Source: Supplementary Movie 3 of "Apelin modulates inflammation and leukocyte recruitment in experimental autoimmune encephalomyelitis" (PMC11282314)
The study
The authors test what a short active form of apelin (A13) and its receptor APJ do in a mouse model of multiple sclerosis, and in cultured human umbilical vein endothelial cells (HUVECs) how they affect the passage of immune cells across the endothelium.

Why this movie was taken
It is one of four conditions in a flow assay (tdTomato or APJ-GFP HUVECs, each with or without A13). Here the HUVEC monolayer expresses tdTomato without added APJ (the control cells) and received A13 from 24 h before; LPS was added 4 h before to mimic inflammation. Human CD4+ T cells were injected upstream under flow (0.8 dyn/cm2). Single panel, phase-contrast only, 10x objective; no fluorescence is shown. In this channel the authors score T cells that have not crossed as white and those that have crossed as black. The printed clock runs from 00:00 to 19:55 (read as min:s), 58 frames, so about 21 s apart. Flow direction is not stated. Scale bar 100 µm.

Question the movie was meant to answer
How do T cells behave on A13-treated control endothelial cells under flow: do they attach, crawl or cross, and where?

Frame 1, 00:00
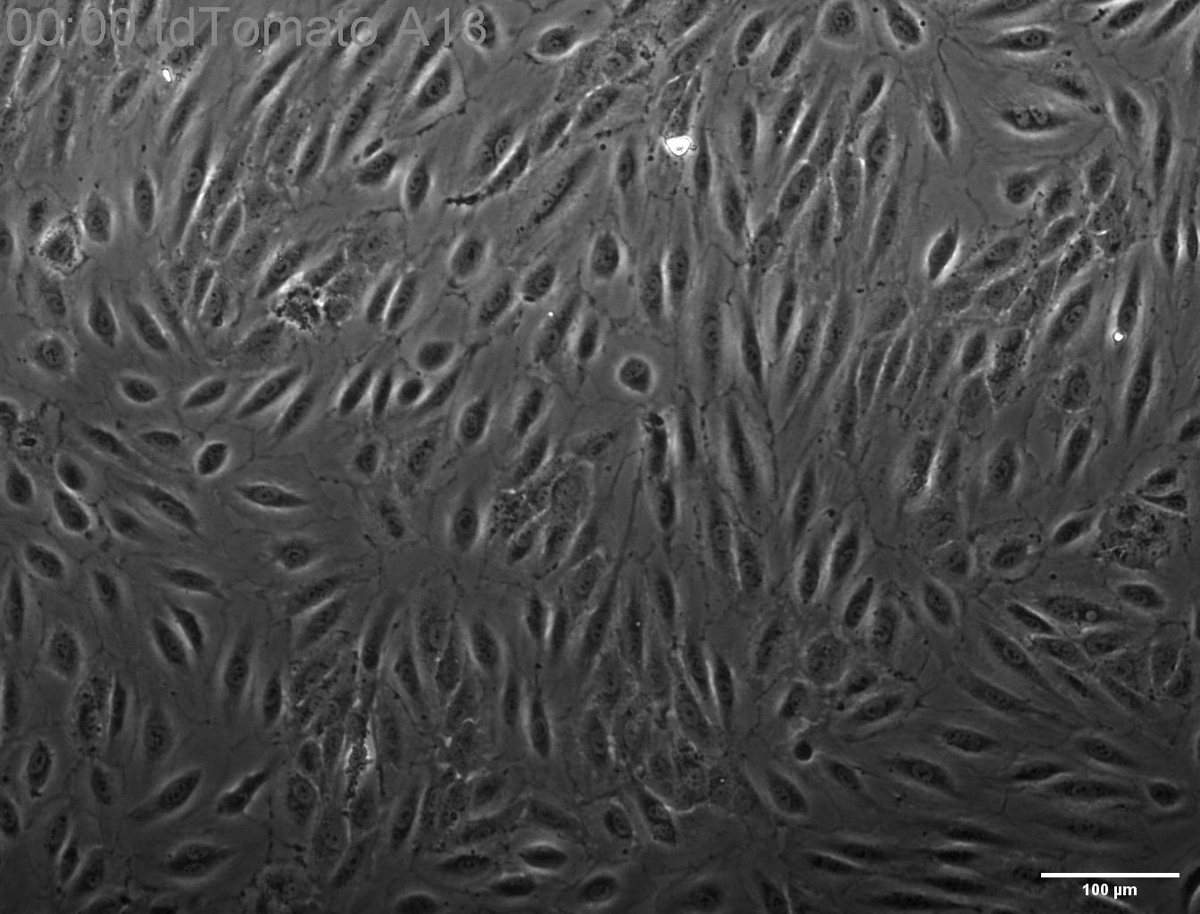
The endothelial monolayer is confluent and at rest, apparently before T cells have accumulated. HUVECs stand in here for an inflamed vessel wall. In such endothelium, LPS is known to act through TLR4 and NF-κB to raise E-selectin, ICAM-1 and VCAM-1; T cells carried by flow are then slowed, arrest through the integrins LFA-1 and VLA-4, crawl, and cross at junctions or, less often, through the cell body. A13 acts on the G-protein-coupled receptor APJ, and since these cells carry no added APJ, any A13 effect would depend on whatever receptor they make themselves.

The endothelial cells cover the field without obvious gaps, spindle-shaped to polygonal, with nucleoli visible in many nuclei and thin borders tracing their contacts. Neighbours align in local swirls rather than along one axis, as expected of cells packed in static culture and only briefly exposed to low shear. A few granular, vacuolated patches are probably stressed or dying cells. Molecular activation by LPS cannot be read from phase contrast.

Only a handful of bright bodies sit on the layer, and they could be early T cells or debris. A T cell rounded on top is refractile and white; one flattened beneath the endothelium turns dark, which is the crossing readout.

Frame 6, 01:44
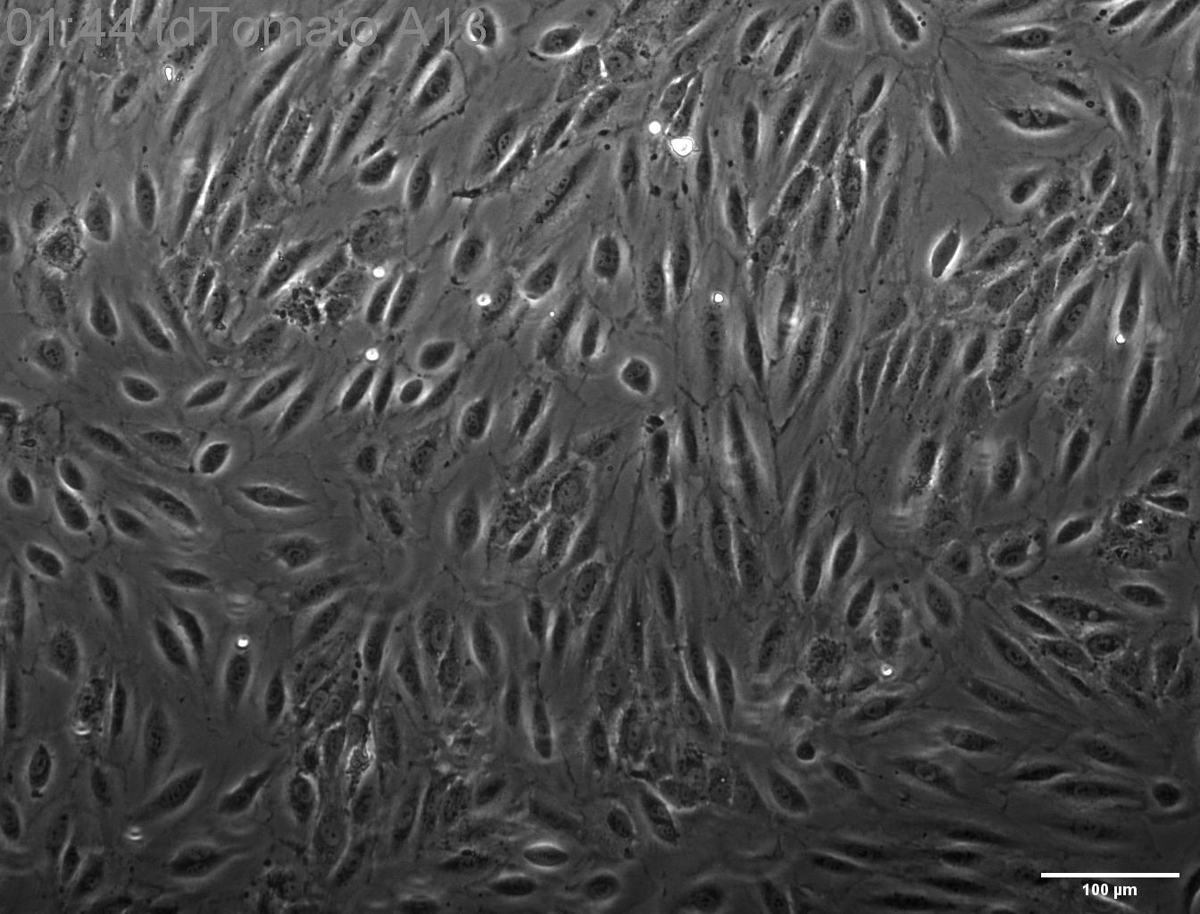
The first wave of T cells has reached the endothelium. The monolayer stays bare until 01:23, then by 01:44 about seven sharp, refractile round cells, roughly 10 µm across, lie scattered singly over it. All are white and rounded, so they are on the luminal side and none has crossed. Fainter, smeared bodies are probably T cells still carried in the stream above the focal plane.

A sharp T cell is close to the endothelial surface, where selectins and VCAM-1 could slow it and chemokine-triggered integrins could then hold it. One frame cannot tell arrest from rolling or a passing contact; staying put in later frames would. The cells lie over both cell bodies and borders, so no preferred landing site is evident yet.

The endothelial cells keep their shape and contacts as the T cells arrive. The bright bodies present at the start have barely moved, which makes debris more likely than early T cells.

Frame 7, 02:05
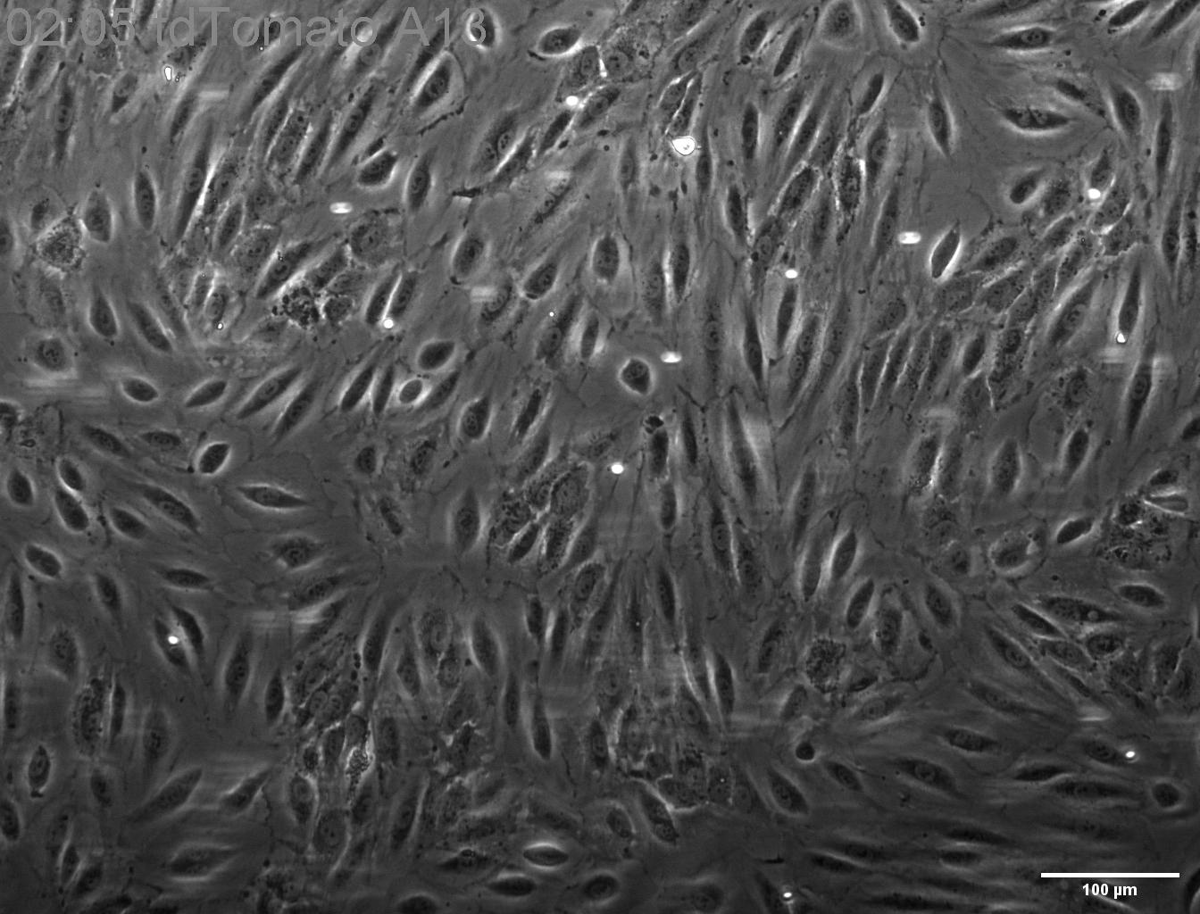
T cells are still being delivered to the endothelium, but most are not yet held. Nearly every site occupied by a sharp, rounded T cell at 01:44 is empty 21 s later, and bright cells lie at new sites. The first arrivals therefore rolled on, detached or were only passing, so sharp focus did not mean firm arrest. The small bright body along a spindle-shaped endothelial cell was already there at 00:00, before any T cell arrived, so it is debris or part of the endothelium, not an early arrest.

More T cells are now drawn out along one common axis, the long axis of the field, as expected if flow carries them during the exposure. The rounder ones are probably slower, perhaps tethering or rolling through selectins or VLA-4 and VCAM-1. Turnover this fast fits contacts before stable integrin adhesion, though frames 21 s apart cannot separate rolling from free transport.

No T cell has spread or turned dark, so crossing is not evident. The endothelial contacts remain intact.

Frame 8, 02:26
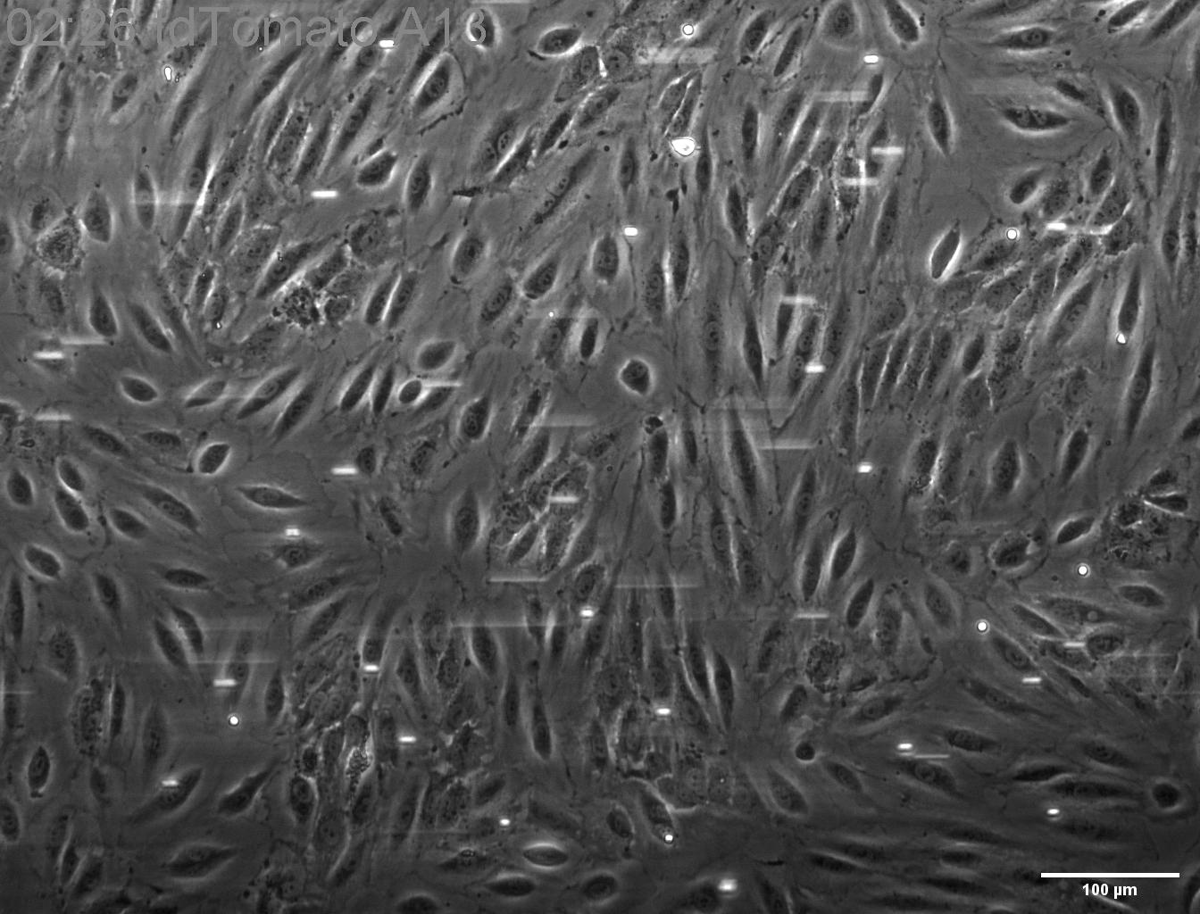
The main T-cell bolus is now passing over the endothelium, and a few cells seem to have been caught. About thirty bright cells are in view, roughly three times the number at 02:05. Most are drawn out along the flow axis: short, bright dashes are probably cells skimming the endothelium, and long, faint streaks are cells higher up, where laminar flow is faster. The longest streaks exceed those at 02:05, so the flow has probably sped up too, unless the exposure changed.

About five to seven T cells stand out as sharp, round and unsmeared, so they hardly moved during the exposure. They are the best candidates for selectin- or integrin-mediated capture, but none sits where a T cell was at 02:05, so lasting arrest is unproven. The small body beside the spindle-shaped endothelial cell has not changed since 00:00 and does not count as a held T cell.

No T cell has flattened or darkened, and the endothelial contacts hold under the heavier traffic.

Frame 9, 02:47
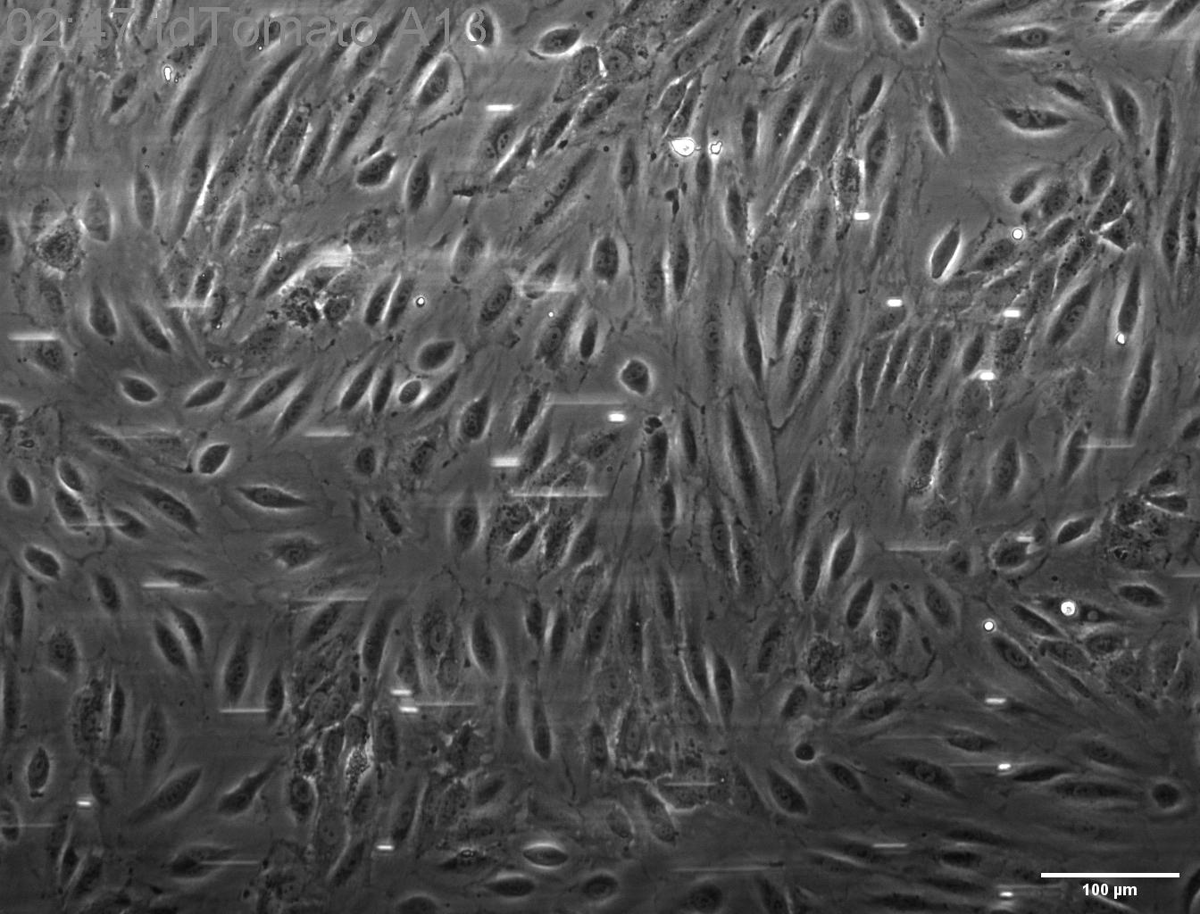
The endothelium now appears to be holding its first T cells. Two sharp, round cells on the right of the monolayer lie only about 5 µm from where similar cells sat at 02:26, while fixed debris and endothelial nuclei have not shifted. Chance replacement at both sites is unlikely, so these are probably the same cells. Both moved the same way along the flow axis, at roughly 0.2–0.3 µm/s, which suggests bonds giving way slowly under drag, or early crawling. At that speed, integrins such as LFA-1 and VLA-4 probably help to slow them, although none of this is labelled.

Most other captures did not last: several round T cells from 02:26 have gone, and a few others have appeared elsewhere, including one beside the large bright debris. Many T cells still stream past as dashes and streaks.

The two retained cells remain white and rounded, without spreading or darkening, so crossing has not begun. The endothelial cells keep their contacts.

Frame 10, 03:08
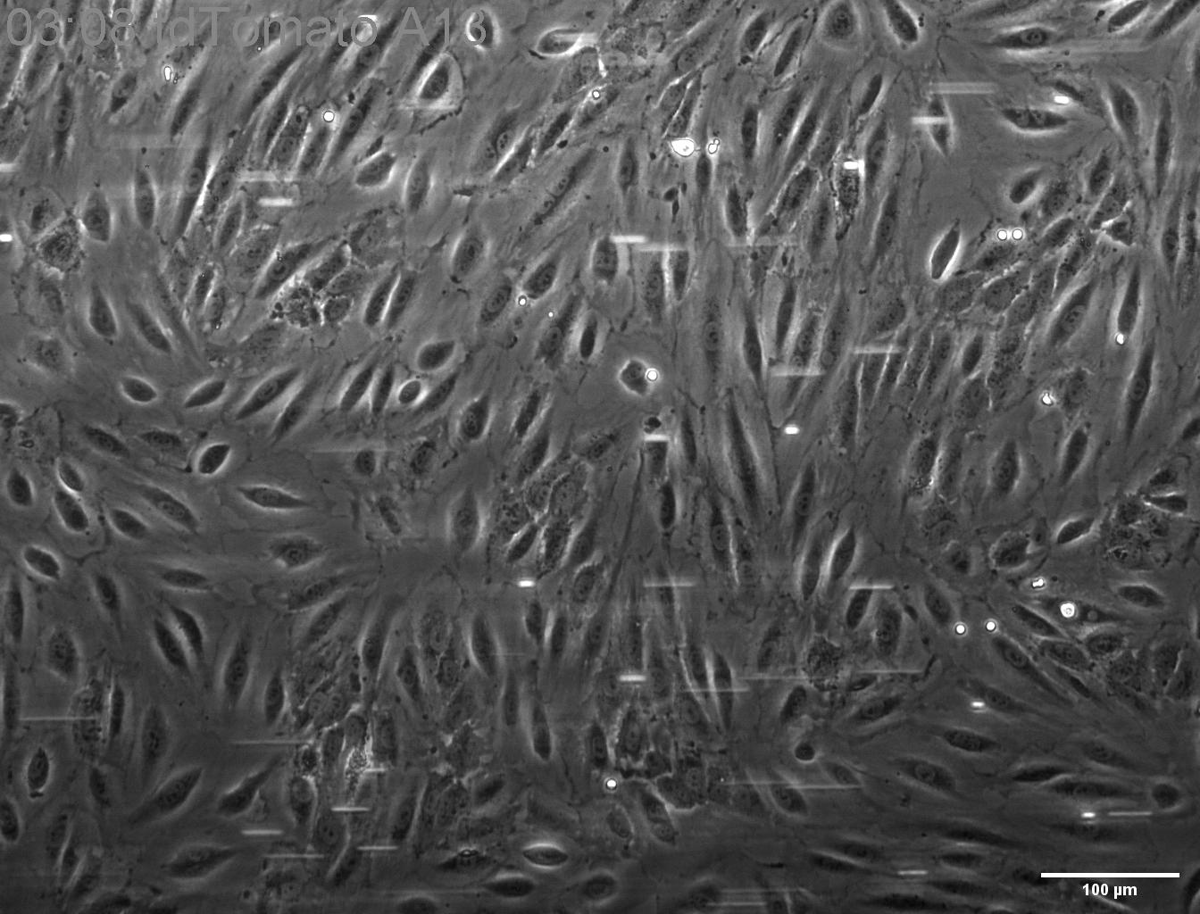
The endothelium has moved from slowing T cells to holding some of them. The two cells retained at 02:47 are still there, now within about 1–2 µm of their earlier positions, so the slow slip has nearly stopped. The T cell beside the large bright debris has stayed as well. Firm arrest fits integrins locking onto ICAM-1 and VCAM-1, though none of this is labelled.

Capture is also increasing: about eight or nine more sharp, round cells now lie on the monolayer, one against a rounded endothelial cell. They are candidates until they stay put. One lies against a retained T cell and another about 20 µm from the other; local patches of activated endothelium, secondary capture by an adherent T cell (known to involve L-selectin and PSGL-1) or chance could explain this.

Loss and delivery continue, with one round cell gone from its site and many streaks still passing. The held cells remain white and mostly rounded, so neither clear crawling nor crossing has begun.

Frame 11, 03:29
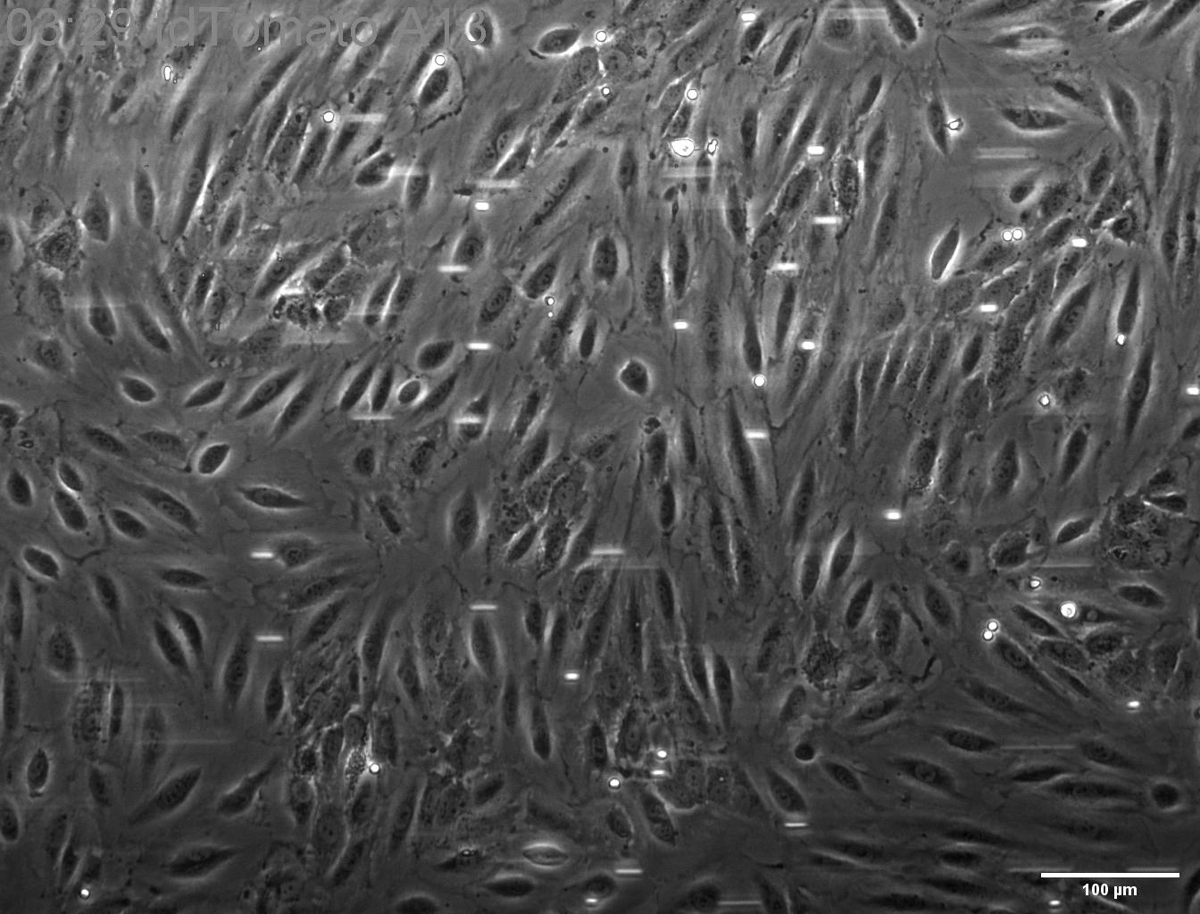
The endothelium keeps adding T cells by slow capture, while its first firmly arrested cells hold. The two retained cells, the one beside the large debris and a round cell in the upper left have stayed within a few micrometres. About 20 µm from one of them, a T cell has apparently closed the gap and now touches it. Another, beside a small bright speck, has probably moved a similar distance the same way along the flow axis. If these are the same cells, they moved at about 1 µm/s, too fast for typical T-cell crawling but fitting slow rolling or slipping on weak bonds. Chance replacement remains possible.

Several new round candidates have appeared, yet the T cell on the rounded endothelial cell has gone, so contact still often fails. A few adherent cells look less round, perhaps starting to spread and polarise. All remain white, and the endothelial contacts look unchanged, so crossing is not evident.

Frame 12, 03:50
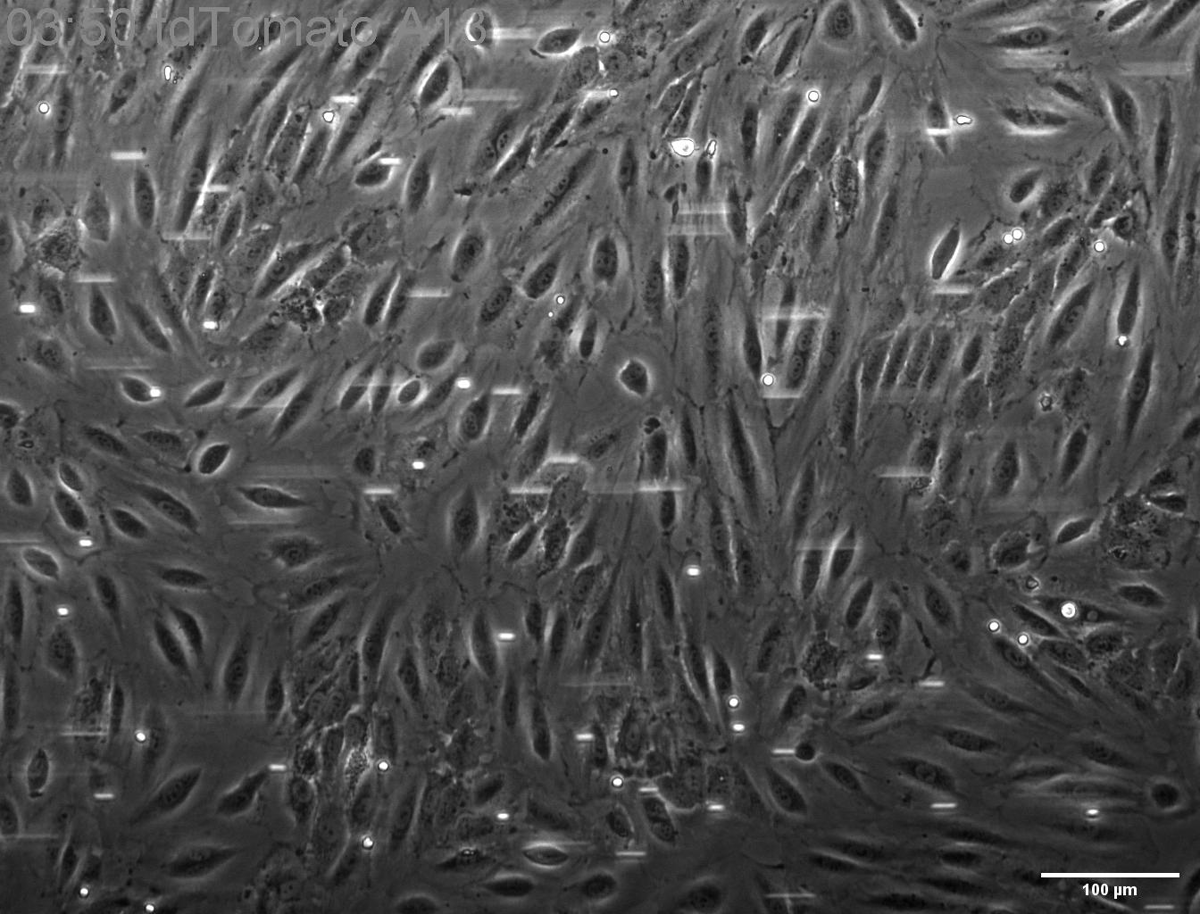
The endothelium is holding most of its captured T cells, but several holds give way slowly. The T cell beside the small speck, one at the tip of a spindle-shaped endothelial cell, and at least three others each appear to have shifted 6–8 µm in the same direction along the flow axis, while the speck and endothelial nuclei stayed put. About 0.3 µm/s, shared by separate cells, probably reflects downstream slipping as bonds break and re-form under drag.

Grip differs between neighbours. In the pair that touched at 03:29, one T cell has held within a few micrometres, while its partner now apparently sits about 22 µm farther along, still at roughly 1 µm/s. That suggests slow rolling past the arrested cell, not lasting secondary capture.

Some held T cells have gone further and are spreading. On the right, two that were bright at 03:29 have dimmed within 21 s to dark-rimmed bodies at the same sites. The cell beside the large debris is drawn out, and one at the upper right is elongated. This fits actin-driven flattening after integrin engagement. A dark rim alone does not show crossing, and endothelial contacts look unchanged.

